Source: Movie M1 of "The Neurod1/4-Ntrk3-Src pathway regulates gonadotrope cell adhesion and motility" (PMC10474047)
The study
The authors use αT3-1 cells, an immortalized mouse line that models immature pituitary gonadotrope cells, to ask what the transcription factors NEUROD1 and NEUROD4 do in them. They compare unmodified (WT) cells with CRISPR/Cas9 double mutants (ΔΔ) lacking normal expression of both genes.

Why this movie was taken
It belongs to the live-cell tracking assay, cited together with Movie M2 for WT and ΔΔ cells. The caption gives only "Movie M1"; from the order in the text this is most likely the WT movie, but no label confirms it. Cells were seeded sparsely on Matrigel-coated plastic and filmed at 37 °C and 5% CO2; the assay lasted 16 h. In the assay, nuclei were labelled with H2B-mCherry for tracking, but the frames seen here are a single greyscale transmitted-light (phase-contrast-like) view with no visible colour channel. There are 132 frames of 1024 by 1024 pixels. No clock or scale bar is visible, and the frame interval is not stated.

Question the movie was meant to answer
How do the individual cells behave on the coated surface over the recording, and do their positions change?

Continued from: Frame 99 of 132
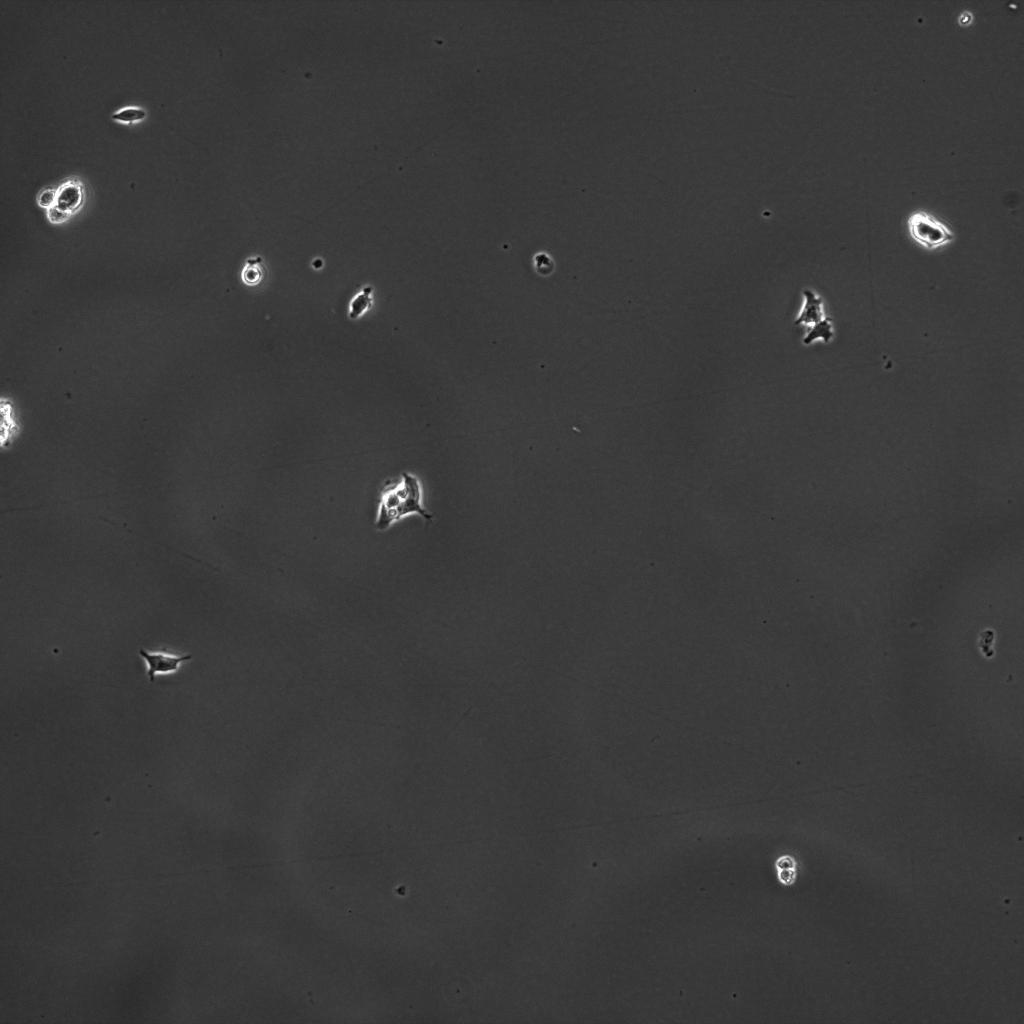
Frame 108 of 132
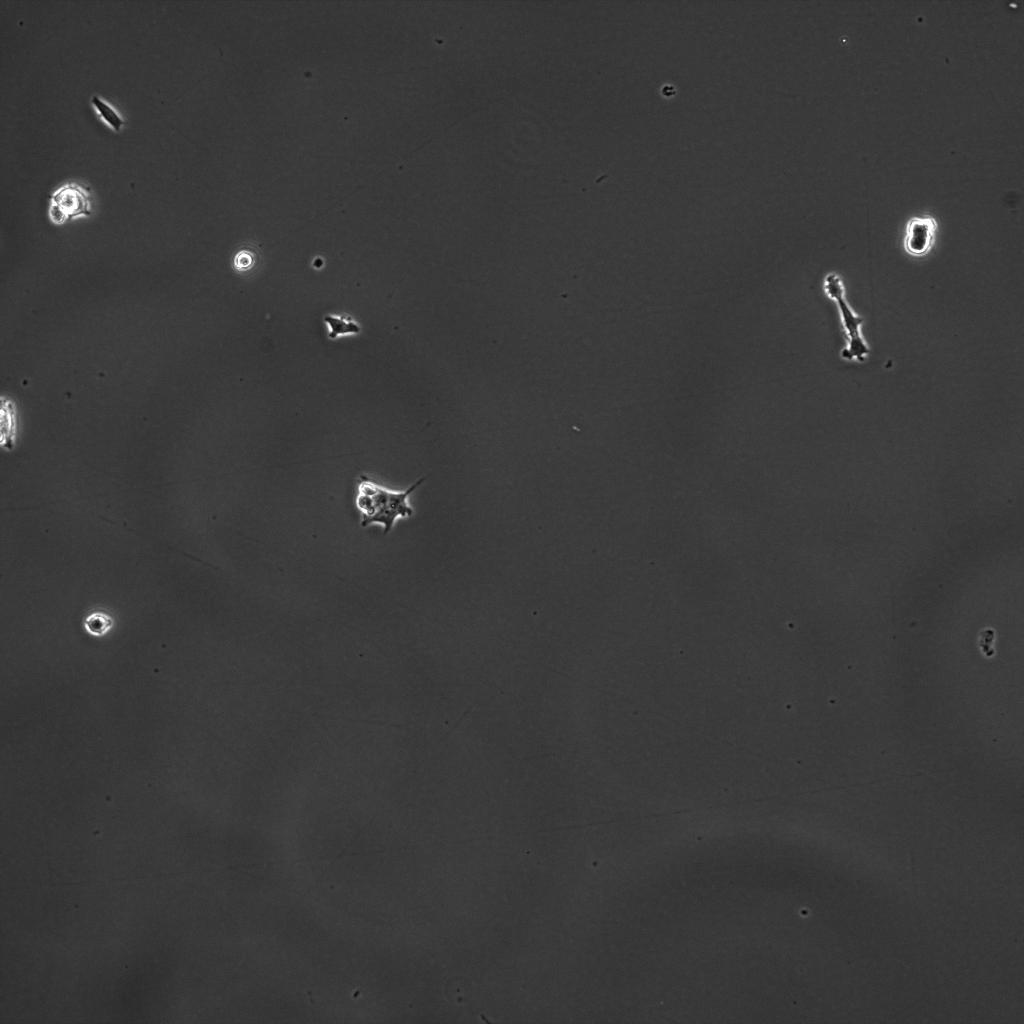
Matrix traction now stretches the joined right-hand pair without separating it. From frame 101 the two bodies pull outward until by frame 108 they span about one and a half times their earlier length, linked by a thin waist. Cell-cell adhesion probably withstands the tension. The upper member then rounds, probably losing grip first.

The cell beside the old aggregate site keeps crawling leftward and against the drift, by over one body length, while alternating between round (frames 101, 103, 108) and spindle or triangular shapes. It does not divide, so rounding may be part of its contract-and-respread movement. A round body meanwhile falls about three times that distance in a single frame, which marks passive transport.

The three-member cluster's largest cell re-spreads by frame 101, then compacts by frame 108, so its lost grip was temporary. The aggregate keeps one arm extended while its round members ride on the opposite side. The small spindle above the cluster, long static, now turns and shifts slightly.

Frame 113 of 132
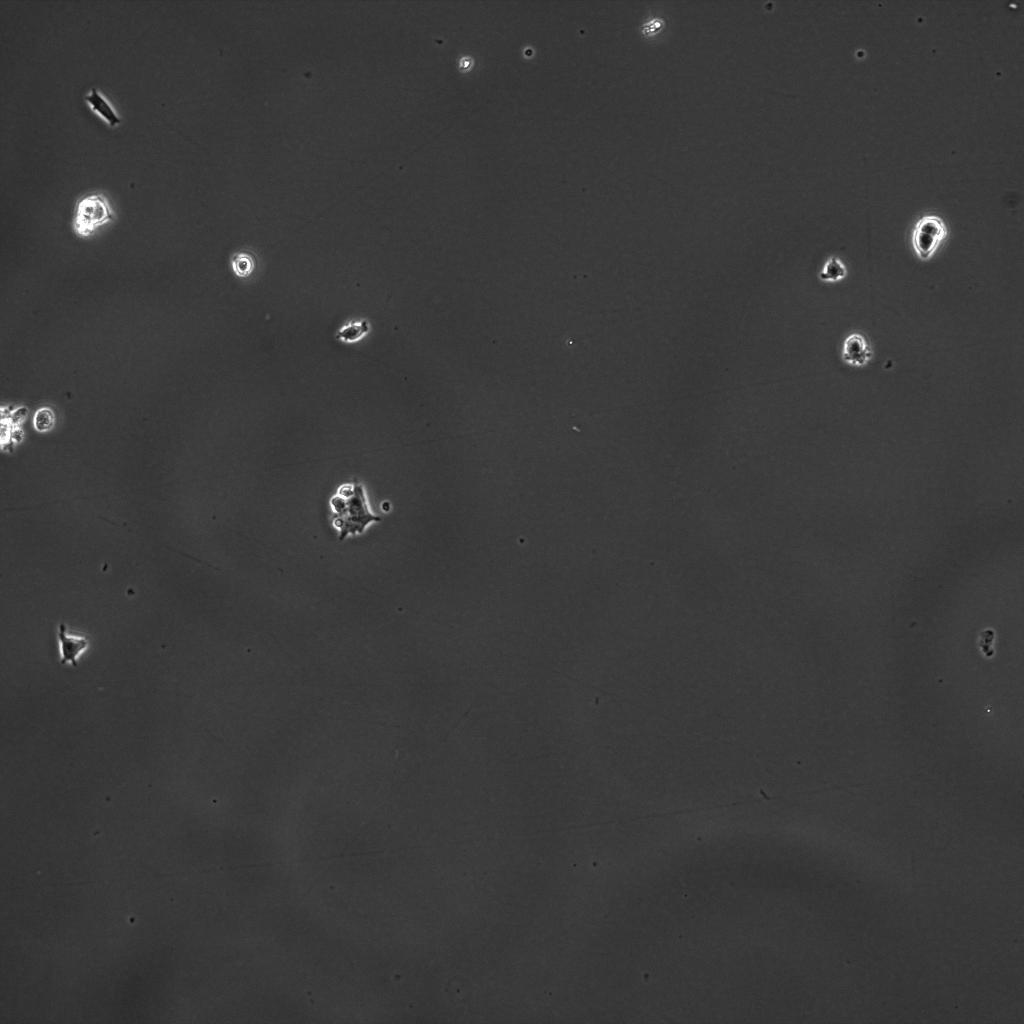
The stretched right-hand pair finally comes apart, so the link I said withstood the tension was only resisting it temporarily. Its waist thins to a thread at frame 111 and is gone by frame 112, and both bodies shorten into compact, separate cells. Opposing traction probably broke their cell-cell contact, and the rapid shortening suggests recoil of stored contractile tension. The two that met by frame 83 are again two single cells.

The lower-left cell runs another crawling cycle: it re-spreads from round to a long spindle by frame 110, shortens, then sprouts three corners, gaining about one body length leftward and downward. The aggregate retracts its long arm in a single frame, rebuilds a pointed front and shifts less than its own width, its round members still riding.

A small dark body stays put until frame 110, then travels down to lie beside the aggregate. A granular round cell similarly enters near the left-edge group. Both look passively delivered; capture is not yet shown.

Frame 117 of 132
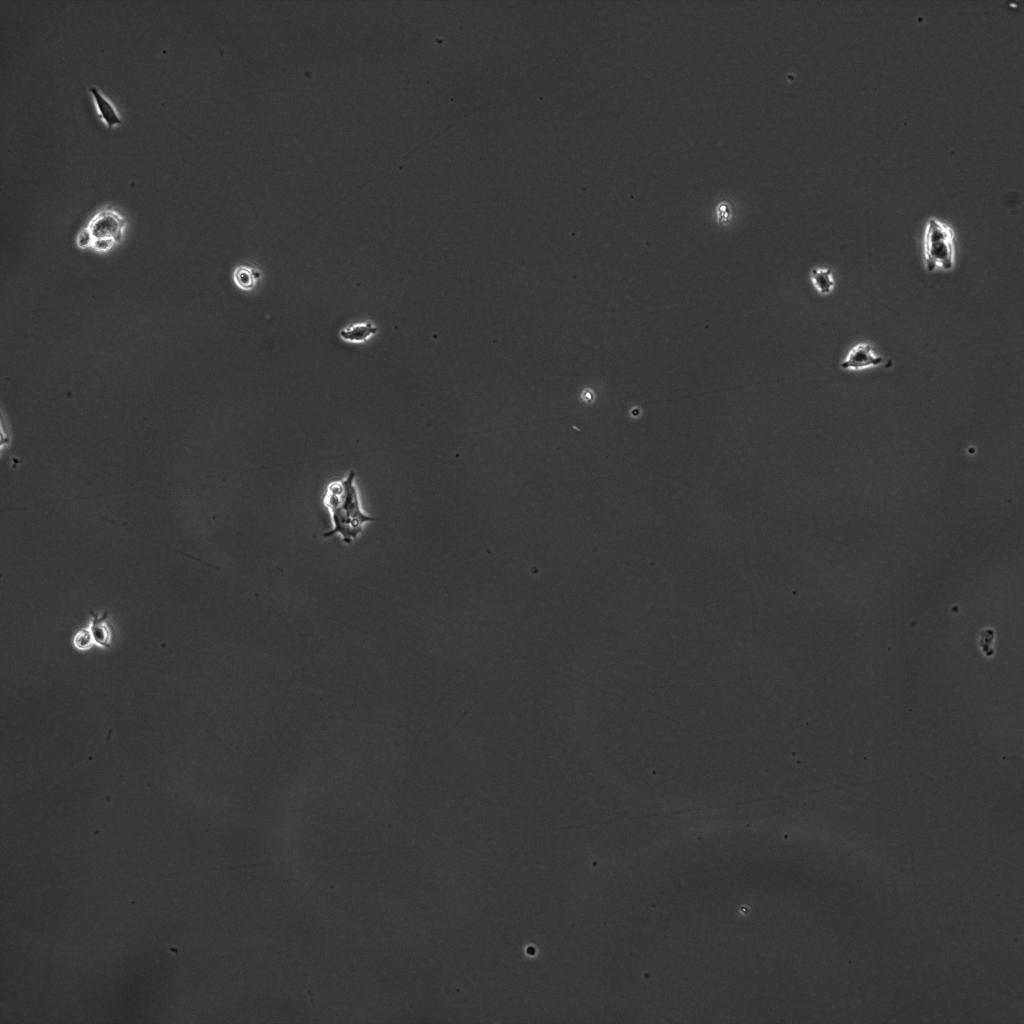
Capture now happens at the lower-left crawling cell. The granular round cell slips past the left-edge group without being held and descends steadily until it reaches the crawler at frame 116; by frame 117 the two are pressed together and the newcomer has slowed. Passive delivery followed by cell-cell adhesion is likely, though one frame of persistence is little proof. The crawler, spindle-shaped for three frames, shortens on contact with its upper processes still extended, perhaps through contraction or partial loss of matrix grip.

The dark body beside the aggregate is swept away by frame 114, so proximity alone does not produce capture. The aggregate meanwhile pulls out into three pointed arms around its riding round members, without real travel.

The separated right-hand cells do not rejoin: the lower stretches into a spindle at frame 116, then becomes triangular, while the upper stays compact. Their neighbour with the passenger regrows corners, and the three-member cluster's largest cell briefly sprouts spikes, then smooths.

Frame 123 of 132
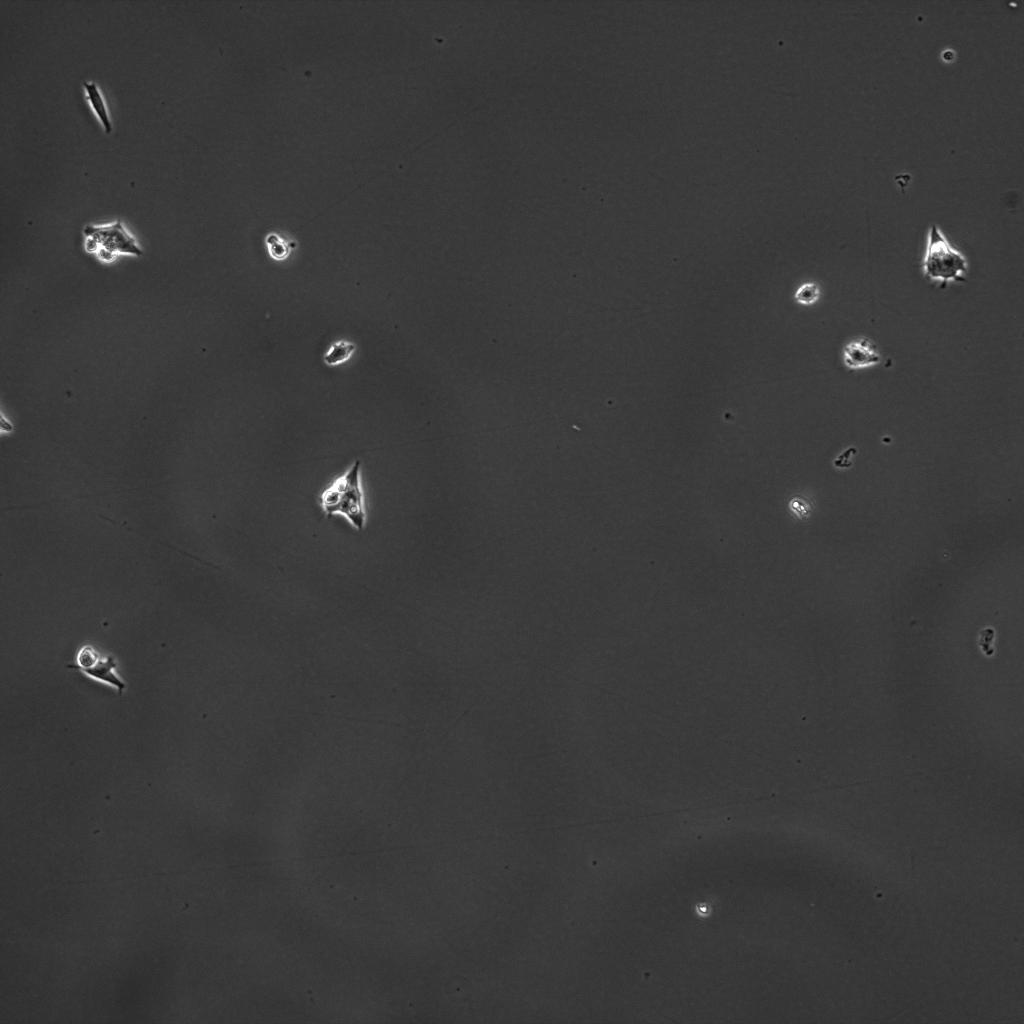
The captured granular cell now stays with its carrier, turning my tentative capture call into a well-supported one. The crawler re-spreads into a spindle by frame 119, broadens at its lower end into a front at frames 120 and 121, then tapers obliquely, advancing about one body length downward. Its round partner shifts less than its own diameter, while free bodies fall many times farther. Cell-cell adhesion probably restrains the passenger as the carrier pulls on the matrix.

The small round cell to the upper right moves nearly two diameters upward, against the drift, mostly by frame 120. It shows no broad front, so weak adhesion or cortical blebbing might drive it. Its new side lobe at frame 123 could be a bleb, a neighbour or early division.

The spindle below it rounds and re-elongates undivided. The three-member cluster's carrier regains corners, and the right-hand carrier compacts, then builds a ragged front opposite a pointed tail; both barely travel, as does the aggregate.

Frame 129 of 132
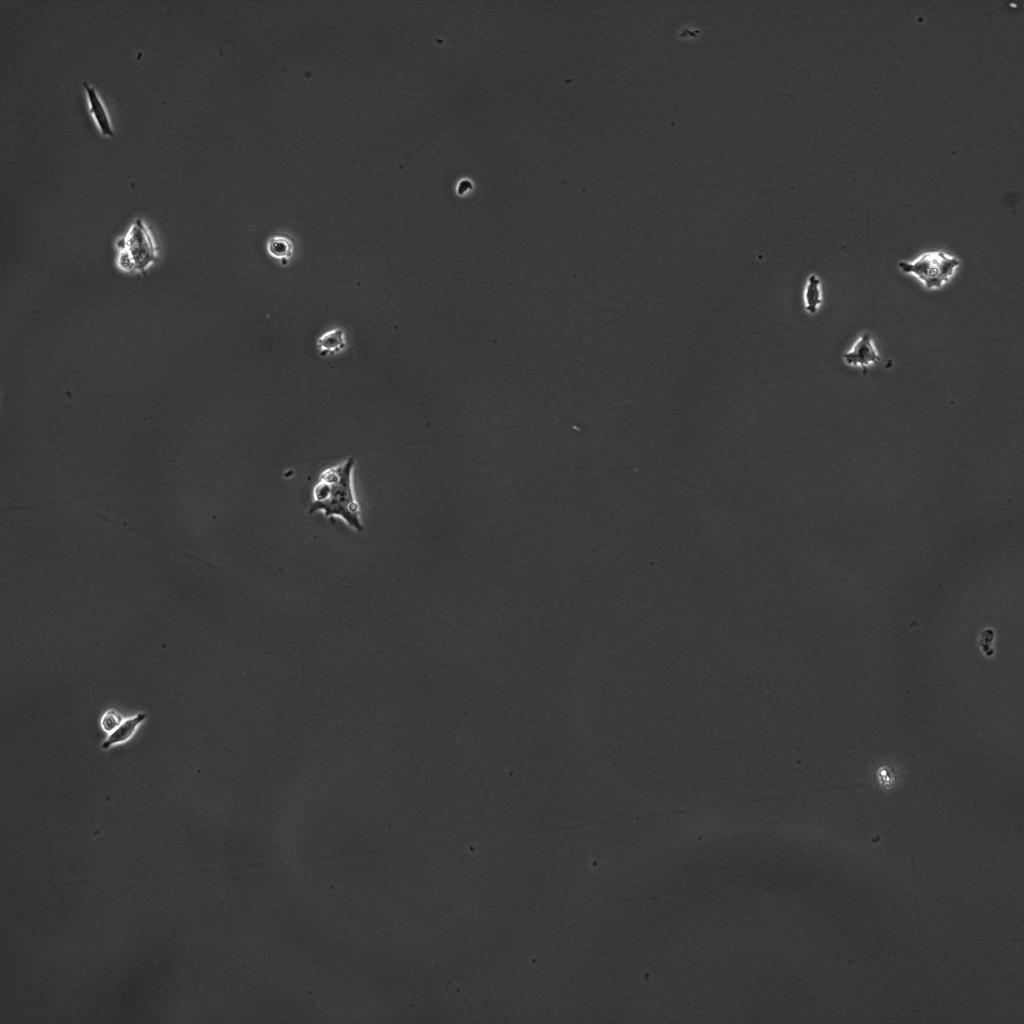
The lower-left carrier now tows its captured passenger. It stretches downward into a tapered spindle by frame 126, shortens toward that end by frame 128 and re-spreads along a new oblique axis. The granular cell follows by more than two of its own diameters, still attached, so the earlier restraint becomes transport. The pair moves broadly with the drift, so flow may help, but the extension-then-shortening sequence suggests traction. A free granular body falls about four times farther over the same frames.

The small round cell's side lobe is gone by frame 124, so early division is unlikely; a bleb or brief contact fits better. The cell below it grows short, competing corners and gains little ground.

The separated right-hand cells stay apart: the upper re-elongates and the lower becomes triangular, so both regain grip. Their neighbour replaces its front-and-tail axis with two opposed processes, and the three-member cluster pivots upright with a small rightward shift: polarity keeps changing faster than position. The left-edge group leaves view again.

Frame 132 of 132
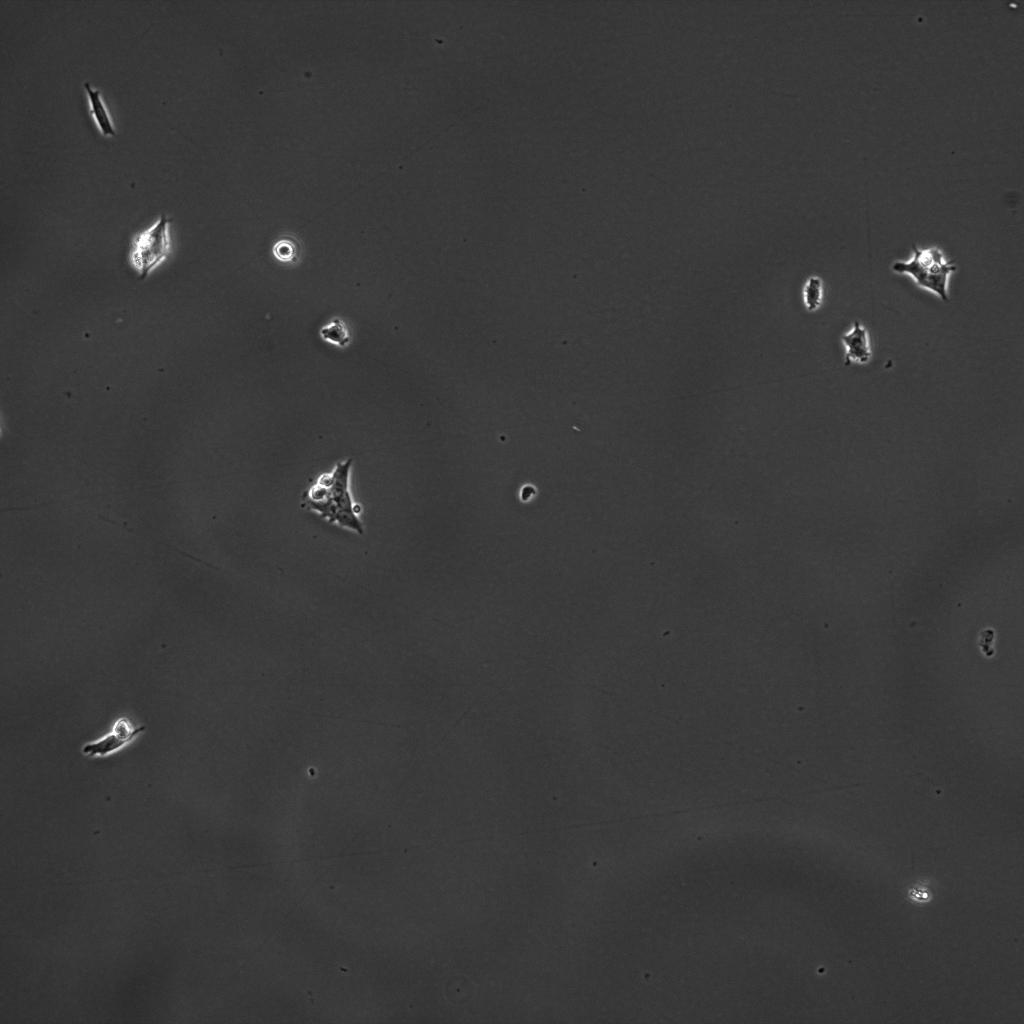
The cells end the recording still rebuilding their shapes faster than they move. The lower-left carrier shortens at frame 131, then stretches out a broad, ragged front with a thin tail behind. Its granular partner stays attached but shifts toward the tail as the carrier extends the other way, so the carrier is probably sliding beneath it. Towing, my earlier description, does not hold over these frames.

The three-member cluster's carrier spreads to several corners, then narrows along an oblique axis, shifting right by less than its length. Its round partners lose distinct outlines, through flattening or overlap. The small round cell elongates, then rounds again in place, and the lower right-hand cell rounds and regrows corners, both undivided.

Free bodies fall many times farther, at differing speeds, while the aggregate barely moves. Positions therefore do change, but probably through slow, intermittent crawling mixed with passive drift, which tracking must separate.

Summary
These gonadotrope-lineage cells move by coupling protrusion, matrix adhesion and probably actomyosin contraction, but their polarity seldom persists. No clock is visible; if 132 frames span the 16 h assay, each is roughly 7 minutes.

Through frame 39, spread cells mostly gained and lost corners, while members of the central cluster stretched, recoiled and rejoined. By frame 41 they had collapsed into an aggregate that captured a small round cell, a former spindle that had lost its grip and drifted in. Several cells rounded. The doublet of frame 21 probably reflects division; the sphere beside the aggregate split into two lobes at frames 53 and 54 but re-spread as one cell, so its cytokinesis probably failed. Many other cells re-spread undivided.

The clearest traveller left the aggregate's side, crossing several body lengths between frames 68 and 132 by repeated elongation, shortening and re-spreading. On the right, a cell that had crawled, rounded and drifted onto its neighbour by frame 83 formed a pair with it, which stretched from frame 101 and separated by frame 112. Round bodies drifted past much faster; one stopped and gripped near frame 92, and another was captured at frame 116 and stayed attached to the end. I called the aggregate nearly static over short intervals, yet it shifts about one length leftward between frames 68 and 132.

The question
The movie answers this partly. Positions clearly change, but unevenly: the crawler beside the aggregate travels far between frames 68, 108 and 132, while the upper-left spindle turns but ends within about a body length of its start. Movement against the drift, as on the right before frame 78, supports active crawling. Most spread cells reshape more than they advance.

Speed and persistence cannot be judged reliably because scale and interval are missing, flow moves weakly attached cells, and rounding, contact and exit from view obscure identities. Neither the genotype nor any NEUROD1/NEUROD4 role can be established from this movie alone.

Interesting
1. Round cells persist on spread carriers, as on the aggregate at frames 108 and 132 and the crawler from frame 116. Cell-cell adhesion could retain weakly spread or dying cells. Attachment is well supported; its mechanism is not. Test with cadherin blocking or calcium chelation (with matrix-adhesion controls), viability dyes and controlled flow.

2. Rounding often reverses without lasting division. The lower-left crawler includes it in its travel, and in the same cell a two-lobed stage at frames 53 and 54 returned to one body of about the original size. Cyclic contraction and adhesion loss could permit repolarisation, and weak adhesion might let a furrow regress, as in some poorly attached fibroblasts (PMC6702736), though imaging stress is possible. I am fairly sure of reversibility, less sure of failed cytokinesis, unsure of function. Test by counting nuclei in the H2B-mCherry channel, with paxillin imaging, mild myosin inhibition, varied Matrigel density and reduced light.

3. Motility differs strongly between neighbours: one spindle stays put while others travel. This could reflect stable cell states, cell-cycle stage or local matrix differences. The difference is clear, its cause unknown. Test with cell-cycle reporters, labelled matrix and longer tracking of identified cells, to see whether slow cells stay slow.

